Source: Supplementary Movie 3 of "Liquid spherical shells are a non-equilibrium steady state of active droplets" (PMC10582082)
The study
The authors study synthetic, cell-free droplets kept out of equilibrium by a chemical fuel. The carbodiimide DIC converts a short peptide (precursor) into a short-lived, positively charged form that binds the polyanion polystyrene sulfonate (pSS) and phase separates into coacervate droplets; hydrolysis then deactivates the peptide. They ask how continuous fuelling affects droplet behaviour.

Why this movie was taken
It follows the droplet material inside one microreactor, a surfactant-stabilised water droplet in fluorinated oil. The water holds 10 mM precursor, 5 mM pSS and 200 mM MES at pH 5.3; the oil holds 0.5 M DIC, which diffuses in continuously. Sulforhodamine B (0.1 µM, shown orange to yellow, brighter for stronger signal) marks the coacervate material. Single panel: each frame is a maximum projection of a confocal Z-stack through the microreactor, so depth is flattened. Imaging began 10 min after fuel was added; the printed clock runs from 0 to 30 min over 62 frames. Scale bar 10 µm.

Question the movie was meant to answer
What happens over time to the number, size, shape and position of the droplets in a continuously fuelled microreactor?

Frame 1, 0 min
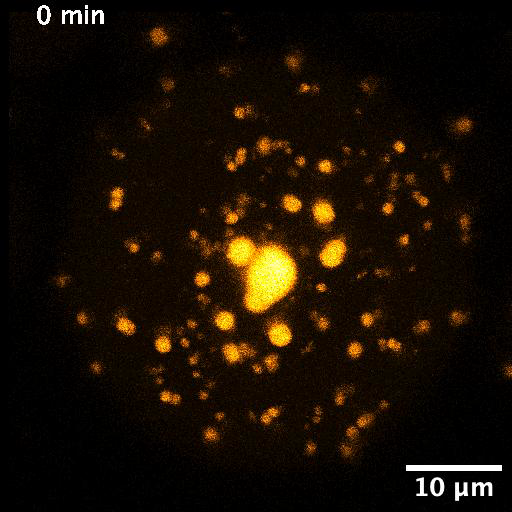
This microreactor is a cell-free chemical reaction confined in a water droplet. DIC enters from the surrounding oil and activates the peptide, which becomes positively charged and binds the polyanion pSS. The two condense into liquid coacervate droplets, while hydrolysis steadily returns the peptide to its non-binding precursor. The coacervate therefore lasts only while activation keeps pace with deactivation. The movie tests what a sustained supply of fuel does to a droplet population that would otherwise be expected to coarsen by fusion and then dissolve as fuel ran out.

Ten minutes after fuelling, condensation is well under way: sulforhodamine B marks dozens of separate droplets, most about 1–2 µm across, scattered through a reactor roughly 40 µm wide. Coarsening has probably begun too, because one body of about 5 by 7 µm near the middle dwarfs the rest. Its tapered, non-spherical outline, with a 3 µm droplet pressed against it, suggests recent or ongoing fusion not yet rounded by surface tension, although flattened depth could make separate droplets appear to touch. The larger droplets cluster toward the middle, which in this projection could mean that dense coacervate is settling to the curved reactor's floor. Paired or smeared small droplets may simply have moved during the Z-stack.

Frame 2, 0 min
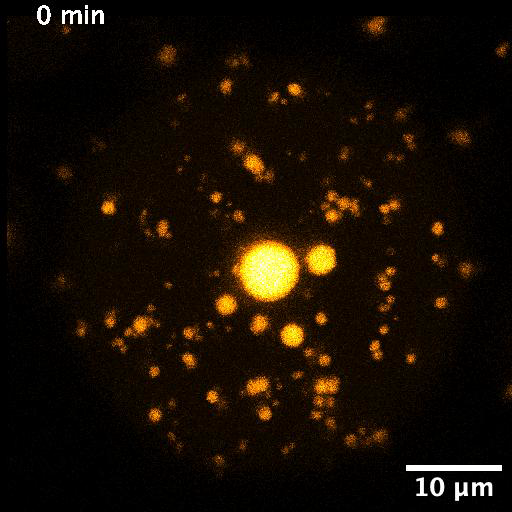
The coacervate behaves as a low-viscosity liquid: in under a minute, the tapered central body has relaxed into a sphere about 6 µm across. Its 3 µm partner is gone from its side, and the sphere's size is roughly what their combined volume would give, so the two have most likely merged. This supports the earlier reading of unfinished fusion, with surface tension now having minimised the shared interface. Beside it, a single droplet of about 3 µm lies near where two slightly smaller ones were. Their volumes also add up about right, so this is probably a second fusion, although neither merger was caught in the act.

Dozens of 1–2 µm droplets remain, but they have moved too far to match individually, so Brownian motion or flow inside the reactor is bringing droplets into new encounters. Coarsening so far fits collision and fusion. Redistribution of existing material is enough to explain the sphere's size; fuel-driven growth may add to it, but so short an interval cannot show it.

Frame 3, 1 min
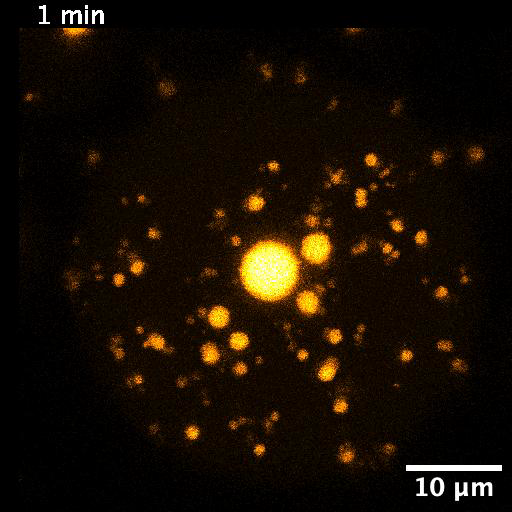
Fusion is probably still thinning the smallest droplets, while the largest pauses. There appear to be fewer specks of about 1 µm or less than before, and several droplets of about 2 µm now lie below the central sphere. No merger can be traced from parent to product, and some faint droplets may have moved or fallen below detection. One elongated body there could be a fusing pair, or a droplet that moved during the Z-stack.

The central coacervate remains about 6 µm across, so neither fusion nor fuel-driven growth has enlarged it measurably. Its 3 µm neighbour has shifted around it without merging, and a droplet of about 2.5 µm, probably one that was lying below, has moved close to it. Proximity in projection need not mean contact, and a film of dilute phase may still separate them. The gathering near the middle fits settling onto a curved floor. The central sphere's apparent stillness is uncertain because the shifted image borders suggest drift correction.

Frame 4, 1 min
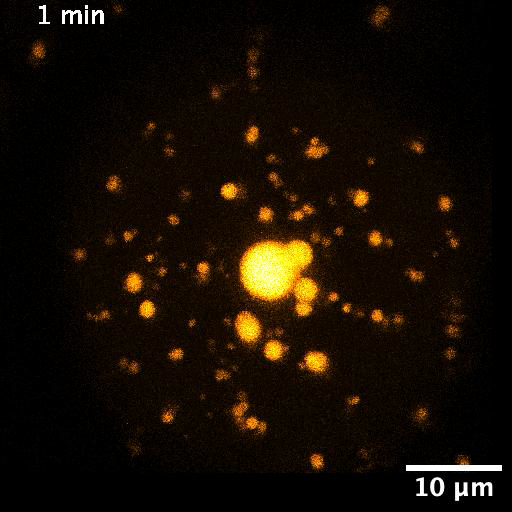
The largest coacervate is probably starting to take up its 3 µm neighbour. The two were separated by a dark gap half a minute ago, and now they share a broad neck with no visible boundary. Surface tension would be expected to draw the smaller droplet in. Until the outline rounds up, though, overlap at different depths remains possible, as does a merger blurred by the time the Z-stack takes. Full merger would widen the 6 µm sphere by only about 5%, so absorbing small droplets barely changes its diameter.

Below it, three droplets of about 2 µm have apparently become two bodies: a round droplet and an ellipse of about 2.5 by 3.3 µm. The ellipse has roughly the volume of two of the originals, which fits a fusion still relaxing, although motion during the scan could also stretch it. Two more droplets now crowd the central body's flank. Coarsening is therefore concentrated near the middle, where large droplets gather, while many small ones remain dispersed farther out.

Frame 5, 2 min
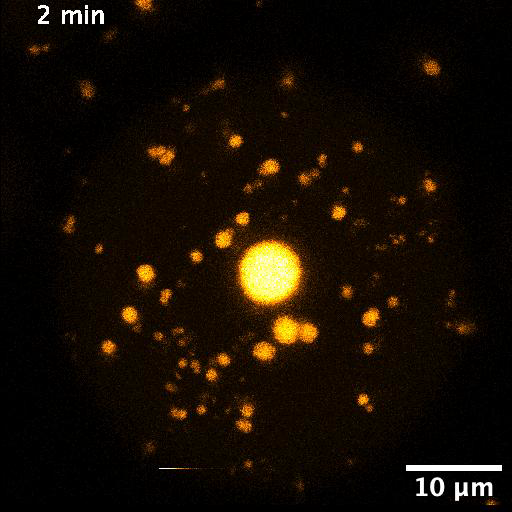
The largest coacervate has completed its fusion. Its 3 µm neighbour is gone, and a smooth sphere about 6.4 µm across, up from roughly 6 µm, stands alone. This supports the earlier reading of the shared neck as a real liquid bridge, which surface tension then closed within about half a minute. The two smaller droplets on its flank have also left. Adding their volumes to the neighbour's would account for the growth, so they were probably absorbed too. They could instead have drifted away, with fuel-driven uptake of new peptide supplying part of the gain.

Just below, the ellipse seen before has probably rounded into a droplet of about 2.8 µm, matching its earlier volume. It now sits against a 2 µm droplet, a likely next merger if they share the same depth.

Dozens of small droplets persist farther out, so fusion is concentrating material in one body faster than it clears the rest. A few droplets lie outside the faint reactor outline and probably belong to neighbouring reactors.

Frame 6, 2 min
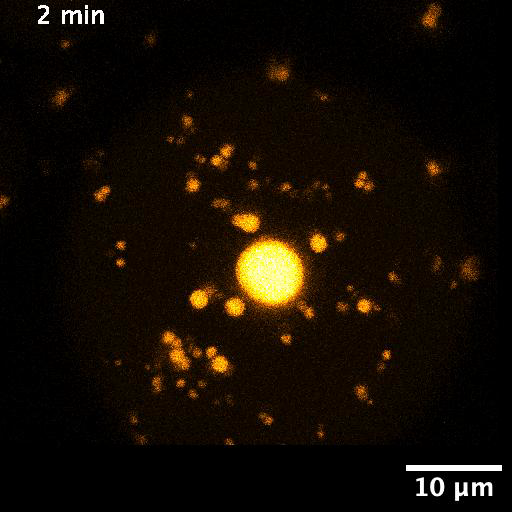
The largest coacervate keeps growing at its neighbours' expense, widening from about 6.4 to 6.8–6.9 µm, roughly a 20% gain in volume. The three droplets that lay just below it (about 2.8, 2.3 and 2 µm) are gone, and nothing as large as the 2.8 µm droplet remains nearby, so at least that one was most likely absorbed, alone or after joining its partner. The outline is already smooth again, so relaxation is still fast compared with the half minute between frames. All three together would supply most of the gain, so fusion alone nearly accounts for it. Other captures or newly activated peptide may have contributed, although small diameter errors become large in volume.

New droplets of about 2 µm have reached the sphere's flanks, including a tapered body of about 2 by 3 µm that may be two fusing droplets or two that overlap in depth. Movement is thus replenishing the pool near the sphere. Small droplets remain numerous, but the shifted field cuts off the reactor's lower edge, so counts cannot be compared.

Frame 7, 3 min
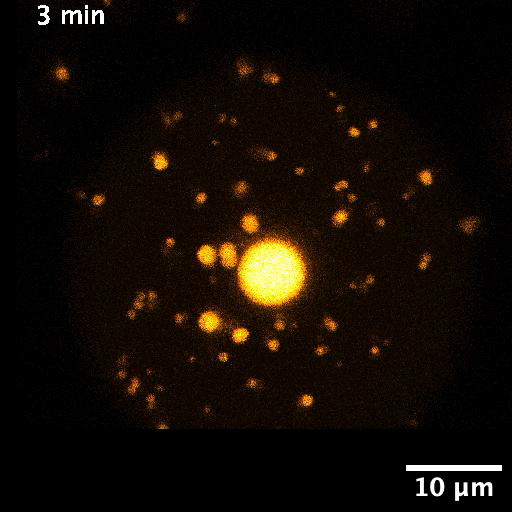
The largest coacervate has paused: it stays round and about 6.9 µm across, despite several neighbours within a few micrometres. Capturing one 2 µm droplet would add only about 2% to its volume, so small captures cannot be ruled out. But the roughly 20% gain of the previous interval was not sustained, which makes steady fuel-driven growth at that pace unlikely and fits occasional captures better.

Coarsening probably continues among the smaller droplets. One of about 2.4 µm now lies beside the large coacervate, bigger than any round satellite half a minute ago and possibly formed from the cluster that lay nearby. The tapered body is gone; a round droplet of about 2 µm near its position could be what it relaxed into, but seems slightly too small to hold all its volume. Another elongated droplet, about 1.8 by 2.6 µm, now nearly touches the large coacervate, either a fusing pair or overlap in depth. Many small droplets remain dispersed, so encounters, rather than relaxation after contact, probably limit coarsening.

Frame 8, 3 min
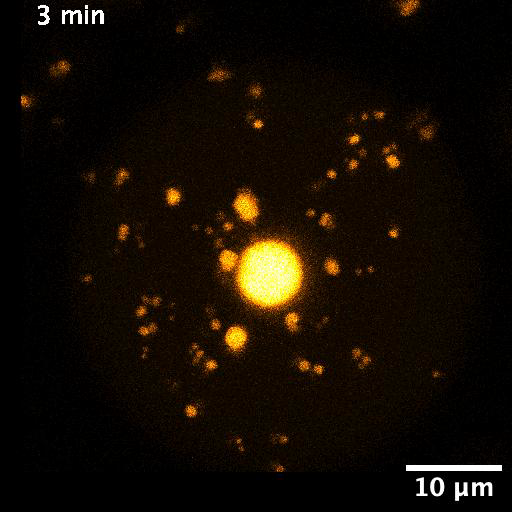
Coarsening is now shifting to the middle-sized droplets, while the largest coacervate stays round and about 7 µm across, with no measurable growth for a second interval. Just above it, where the biggest droplet was about 2 µm, there is now a tilted body of about 2.5 by 3.4 µm. It holds roughly the volume of two or three of the satellites that were nearby, and fewer of them remain, so it is probably a fusion still relaxing under surface tension. Overlap in depth or motion during the Z-stack could also stretch it.

Below, a 1.8 µm droplet has vanished from beside its 2.4 µm neighbour, which now lies closer to the large coacervate and is perhaps slightly bigger; they may have fused, or the smaller may have been captured or drifted off. Another droplet of about 2 µm now abuts the large coacervate, with an outline that remains distinct, so contact is not proven.

Many small droplets persist. This stall, despite so many close neighbours, suggests that proximity alone does not guarantee rapid merger.

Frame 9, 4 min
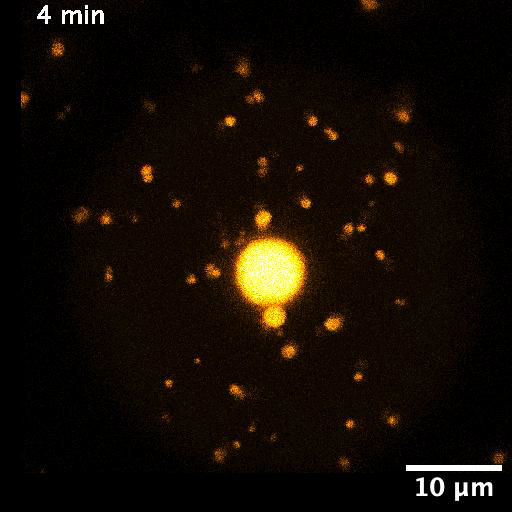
The largest coacervate is probably growing again, from about 6.9 to at most 7.1 µm. A 2.4 µm droplet lying against it makes the new outline hard to measure, so the gain, perhaps 5% in volume, is close to the measurement limit. The tilted 2.5 by 3.4 µm body just above it is gone, and the largest coacervate most likely captured it. That alone would supply about 6%, so no other source is needed. The 2 µm droplet on its flank may have joined too, or moved to become the 1.8 µm droplet now above it. The upper outline shows no trace of a bulge, so relaxation is again complete within one interval.

The 2.4 µm droplet has probably travelled from below to lie against the large coacervate, though it could instead be the tilted body, moved and rounded. A visible outline still separates the two, so they may only overlap in depth or keep a thin film between them. Farther out, the clusters of specks at the lower left have dispersed, and fewer tiny droplets are visible overall, consistent with continuing fusion, though dissolution or loss below detection remains possible.

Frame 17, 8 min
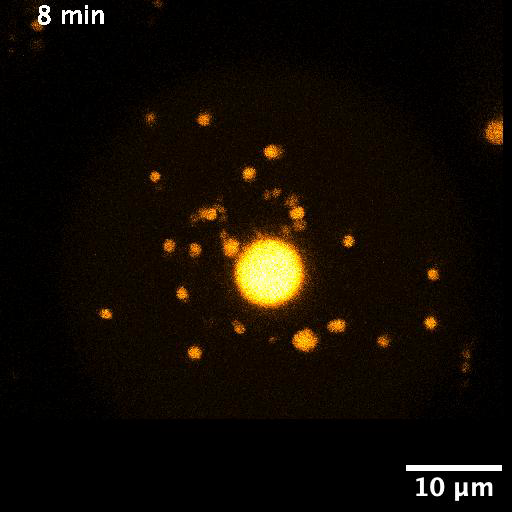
The large coacervate has almost stopped growing while the droplets around it rearrange and thin out. Over about four minutes it stays round and near 7.1–7.2 µm across. Its 2.4 µm neighbour first came away as a separate droplet, so their earlier contact was overlap in depth or touching without fusion. About half a minute later the neighbour was back against the lower edge, joined to it with no dark gap, and by the next view it was gone and the outline was smooth. It was therefore probably captured around 5 min, which would add about 4% to the large coacervate's volume, near the limit of measurement. Touching thus led to fusion only on a second meeting.

Small droplets have thinned by roughly a third, especially near the reactor's upper rim, and those left lie nearer the middle than before, while a 2.5 µm droplet now sits below the large one. Fusion and inward movement, probably settling, would explain this, but the cropped lower edge may hide some droplets and dissolution cannot be excluded. The nearly steady size fits activation and hydrolysis being close to balanced, with captures now adding little to so large a body.

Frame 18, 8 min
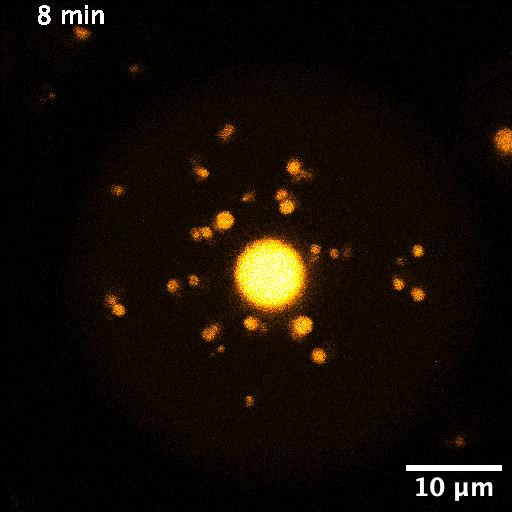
The coacervates are mostly rearranging, and net coarsening over this interval is slight. The large one stays round at about 7.2 µm; any widening is within measurement error. The droplet of about 1.8 µm that touched its upper flank is gone from there, while one of about 2 µm now lies a few micrometres away. It has either drifted off or been captured and replaced, so apparent contact again does not prove fusion. The 2.5 µm droplet below has probably moved closer, though it now measures slightly smaller, perhaps through blur. Two dozen or so small droplets remain, some paired or smeared, which may be encounters or motion during the Z-stack.

With the reactor's lower part now in view, only one small droplet is evident far below the large coacervate. Cropping therefore probably hid few, which strengthens the earlier reading of a thinning population. The large coacervate sits close to the reactor's centre in projection, as expected if it rests at the lowest point of a curved floor, although its depth is unknown.

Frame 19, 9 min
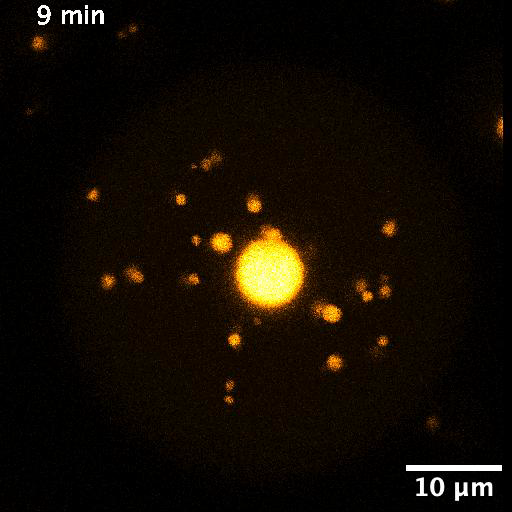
The large coacervate may be taking up another droplet, but its size is holding steady, still round and about 7.1–7.2 µm across. A dimmer body about 2 µm wide now joins its upper edge with no dark gap, probably from the small group that lay just above. It could be an early liquid bridge, or simply a droplet overlapping at another depth. Full uptake would add only about 2% to the volume, so diameter alone could not confirm it.

The larger satellites show no uniform inward drift. One just over 2 µm across has probably approached from the upper left, leaving a gap of about 1 µm, while the one below has apparently moved away and now touches a faint companion. Diffusion or internal flow therefore still shifts droplets, even if settling biases them toward the middle. The small droplets have redistributed without a clear change in number over this half minute; paired specks may be single droplets that moved during the Z-stack. Over the whole run their number has fallen steadily, by more than half since 1 min, so a single interval is simply too short to show coarsening. The persistence of small droplets beside so large a neighbour suggests that fuel is still maintaining the coacervate material.

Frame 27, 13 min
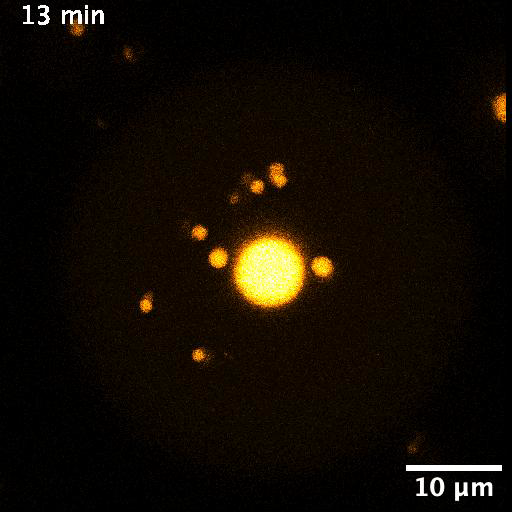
Coarsening is clearing the small coacervates: about two dozen at 9 min have fallen to roughly ten. The dim body on the large coacervate's upper edge first broadened into a clear bump, then was gone within about a minute of first joining it, leaving a smooth upper edge, so it was probably captured. Two later droplets touched the flanks but then appeared separated by gaps, showing again that contact in projection need not mean fusion.

Satellites also merge with each other: a close pair on the right became one elongated body, and the round 2.2 µm droplet now beside the large coacervate is probably its product. The survivors lie mostly nearer the middle, at a median of about 10 µm from the large coacervate compared with about 14 µm in the first minutes. This fits settling on a curved floor concentrating encounters, as reported for other pSS coacervates in microfluidic droplets, where nearly all lay at the bottom and fused there (PMC9400878).

The large coacervate measures about 7.3 µm, barely above measurement error, but that small widening could hold much of the lost droplets' volume. Transfer of dissolved material from small droplets to large could contribute. Because the large coacervate has not shrunk, fuel loss is an unlikely cause of the disappearances.

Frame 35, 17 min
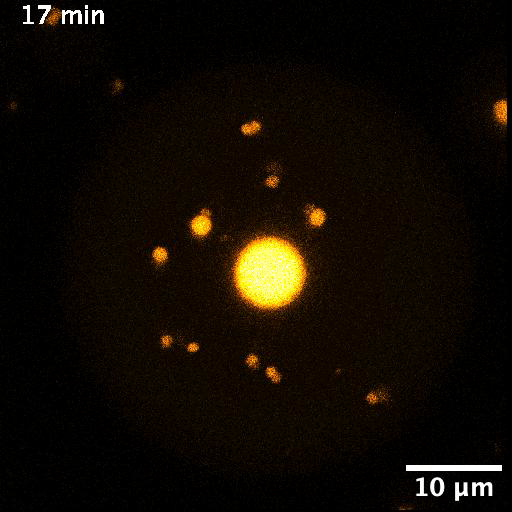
The coacervate population has reached a plateau in number: the large body stays round at about 7.3 µm, the same as four minutes ago, and about ten to twelve small satellites remain. The rapid clearing seen up to 13 min has therefore not continued. The slightly higher count than at 13 min need not mean new droplets, because a small droplet moving during the Z-stack can appear as several specks.

Fusion now shows best among the satellites. Around 14–15 min two droplets of about 2 µm appeared side by side on the left, and soon afterward a single round droplet of about 2.3 µm lay there, probably their product or that of one of them with a smaller neighbour, although one droplet recorded twice is possible. It then moved round from the lower left to the upper left without being absorbed. Both droplets beside the large coacervate have left its flanks, and others came close or touched it in projection without measurably enlarging it. One or two may have been captured, but at this size that would not show. Movement is thus brisk while merging is infrequent.

The large coacervate stays almost concentric with the reactor while its satellites roam. Settling could explain this, since Brownian motion disperses small droplets more. Its constant size fits activation balancing hydrolysis, with DIC still arriving from the oil.

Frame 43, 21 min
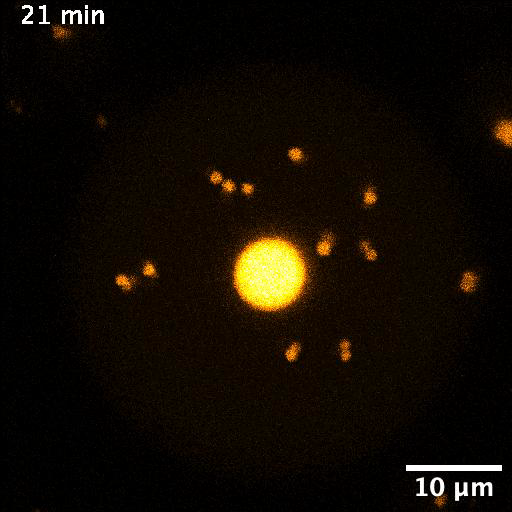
The coacervates remain on the plateau: the large body is still round and about 7.4–7.5 µm across, with about a dozen satellites around it. One capture is likely. Early in this interval a droplet of about 2 µm touched its left flank, and the 2.3 µm satellite is no longer evident. Its uptake would add only about 3% in volume. A slightly smaller droplet lay beyond a gap soon afterward, however, so the toucher may instead have moved away.

Satellites gathered below and to the right of the large body around 19 min, then spread around it again without collapsing into one, so mergers remain infrequent. Most now measure about 1–1.7 µm, and close pairs may be single droplets caught twice as they moved during the Z-stack.

A similar count despite a probable loss could mean little fusion or replenishment by new condensation, but no birth is visible. Sustained fuelling probably maintains the coacervate material. The large body looks filled, although a maximum projection would hide an internal cavity.

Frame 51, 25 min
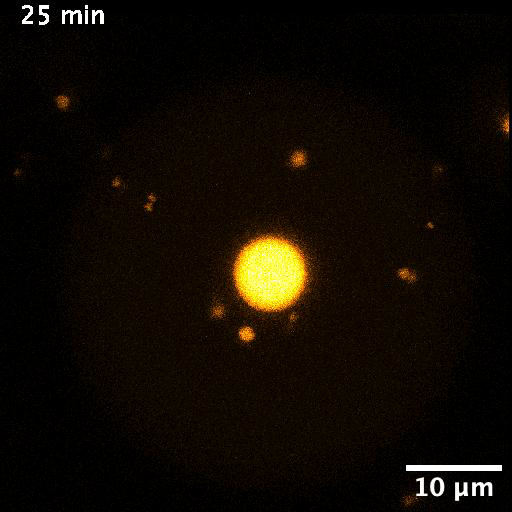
Coarsening has resumed among the satellites after several minutes with a steady count. About a dozen in and around the projected reactor fell to roughly five by 23 min. A droplet of about 2 µm beside the large coacervate's upper right flank enlarged to about 2.4 µm at 21–22 min, probably by fusing with another satellite. Next a bump appeared joined to that flank, and half a minute later it had vanished, leaving a smooth outline and no free satellite of that size nearby. This is one of the better candidates for capture, although the droplet could have drifted off. Others disappeared to the left soon afterward without a traceable merger.

The large coacervate stays round and near 7.5 µm; such a capture would add only about 1% to its diameter. Its width has nevertheless crept up by a few per cent since 8 min, which is about what the lost satellites could supply.

Several of the bodies now visible are dim specks of 1 µm or less, seen from about 23 min on. They may be new condensates nucleated by continued activation, older droplets shrinking as material transfers to the large one, or droplets caught only partly as they moved during the Z-stack. The specks make the final count an uncertain guide, but most of the material clearly remains in one body.

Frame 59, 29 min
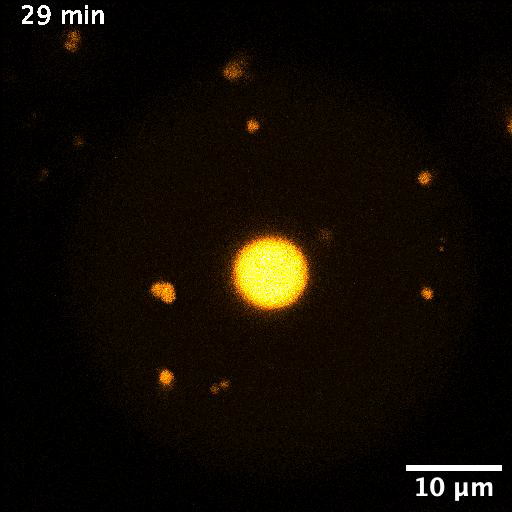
The microreactor is holding one large coacervate with a sparse, mobile set of satellites, and net coarsening over these four minutes is too small to measure. The large body stays round, and its width is unchanged within error at about 7.4–7.5 µm. A droplet touched its lower left flank soon after 25 min and another its lower right flank at 28 min. Neither is there now, and droplets nearby leave both capture and departure possible.

About seven to ten satellites and specks remain, much as before, so the specks alone do not show a shrinking population. A two-lobed body of about 2.5 µm may be a fusing pair, or one droplet that moved during the Z-stack. Apart from one dim speck, satellites now lie several micrometres from the large coacervate, more widely spread than over most of the past 15 minutes. With so few droplets this may be a passing arrangement, and it does not overturn the earlier inward bias. It does show that Brownian motion easily lifts and scatters droplets this small. Internal flow is another possibility, though none was found in comparable microfluidic droplets (PMC9400878).

Persistent coacervate 40 min after fuelling fits continued activation offsetting hydrolysis.

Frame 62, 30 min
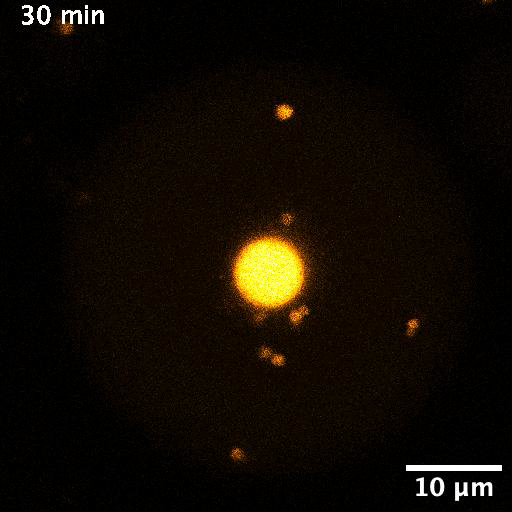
The reactor ends this half hour with nearly all its visible coacervate in one stable sphere, while the satellites still roam and no capture is evident in the last minute. The sphere measures about 7.2–7.3 µm in the last two views, slightly under the 7.4–7.5 µm of the preceding minutes. So brief a dip may come from how the Z-stack sampled it and is too short to call shrinkage. About six or seven satellites or close pairs remain, and several have moved in close to the sphere within the last minute, so the wide spread at 29 min was indeed passing. The two-lobed body left no satellite large enough to be its fusion product, which favours one droplet recorded twice or two that separated, though capture is possible.

Since it first rounded up, the central body has gained roughly three quarters in volume as dozens of droplets thinned to a few. The volume lost by the satellites is enough to account for most of that gain, and visible coacervate has stayed about constant in total since 4 min, so fusion explains the growth and no net fuel-driven growth is needed. The remaining satellites would hold under a tenth of the volume. Continued activation probably sustains this material against hydrolysis, and settling best explains its central position.

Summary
DIC, diffusing from the oil into a roughly 40 µm microreactor, converts the peptide into a cation that binds pSS and condenses with it, while hydrolysis returns the peptide to its non-binding precursor. At 0 min on the clock, ten minutes after fuelling, dozens of 1–3 µm coacervates surrounded one irregular body of about 5 by 7 µm. Within a minute, surface tension had rounded this body into a sphere of about 6.1 µm. Neighbours then vanished from its sides as it widened to about 6.4 and then 6.9 µm by 2–3 min, best explained by fusion. It measured about 7.1 µm at 8 min, 7.3 µm at 17 min and 7.4–7.5 µm from 21 to 29 min, a slow creep rather than a sharp stop, with a slight, brief dip at the very end. Satellites fell to about two dozen at 8 min and about ten at 13 min, held near ten to twelve until 21 min, and numbered about five to ten from 23 to 30 min. Despite hydrolysis, the material persisted, consistent with activation balancing deactivation.

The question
The movie answers most of the question clearly. Number fell steeply until 13 min and then only slowly, although motion during Z-stacks makes counts approximate. Material became concentrated in one coacervate, whose volume grew by about three quarters, mostly before 8 min. Its shape changed from irregular at 0 min to a sphere, interrupted only by brief bulges where droplets joined or overlapped. It remained near the reactor's centre in projection while satellites roamed; over 8–20 min these lay nearer the middle (median about 10 µm from the large body) than at the start (about 14 µm). Position is answered only partly, because the projection hides depth; it would also hide an internal cavity. Fusion is strongly supported by disappearances, necks and rounding, but most mergers were inferred. This movie has no control. In the paper's single-dose movie (10 mM DIC, more precursor, an open chamber) all droplets shrank and were gone by about 5 min, which fits a need for continued fuel, though those conditions differ in more than the fuelling.

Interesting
1. Total visible coacervate volume stayed about constant from 4 to 29 min, so the large sphere grew mainly by collecting existing droplets. Before 4 min the total was perhaps 10–15% lower, within the error of sizing small moving droplets, so some early fuel-driven growth is not excluded. Fusion-dominated growth is known from related fuelled coacervates in microfluidic droplets (PMC9400878). Calibrated three-dimensional volumes and measured activated peptide over time would test this.

2. Some satellites persisted despite repeated apparent contact with the large sphere; one touched, separated, and vanished only after a second contact. Depth overlap may explain this, but a slowly draining film or interfacial charge could delay fusion, and new nucleation could replenish satellites. Persistence is clear; its cause is not. Faster volumetric imaging, droplet tracking and varied salt would separate these.

3. The large sphere stayed concentric with the reactor outline to within about 1 µm, so drift correction alone does not explain its centring. Settling onto a curved floor is likeliest, since other pSS coacervates were found lying at the bottom of such reactors (PMC9400878), but fuel or product gradients could contribute. Confidence is moderate. Side views, density matching and reactors of different sizes would distinguish these explanations.

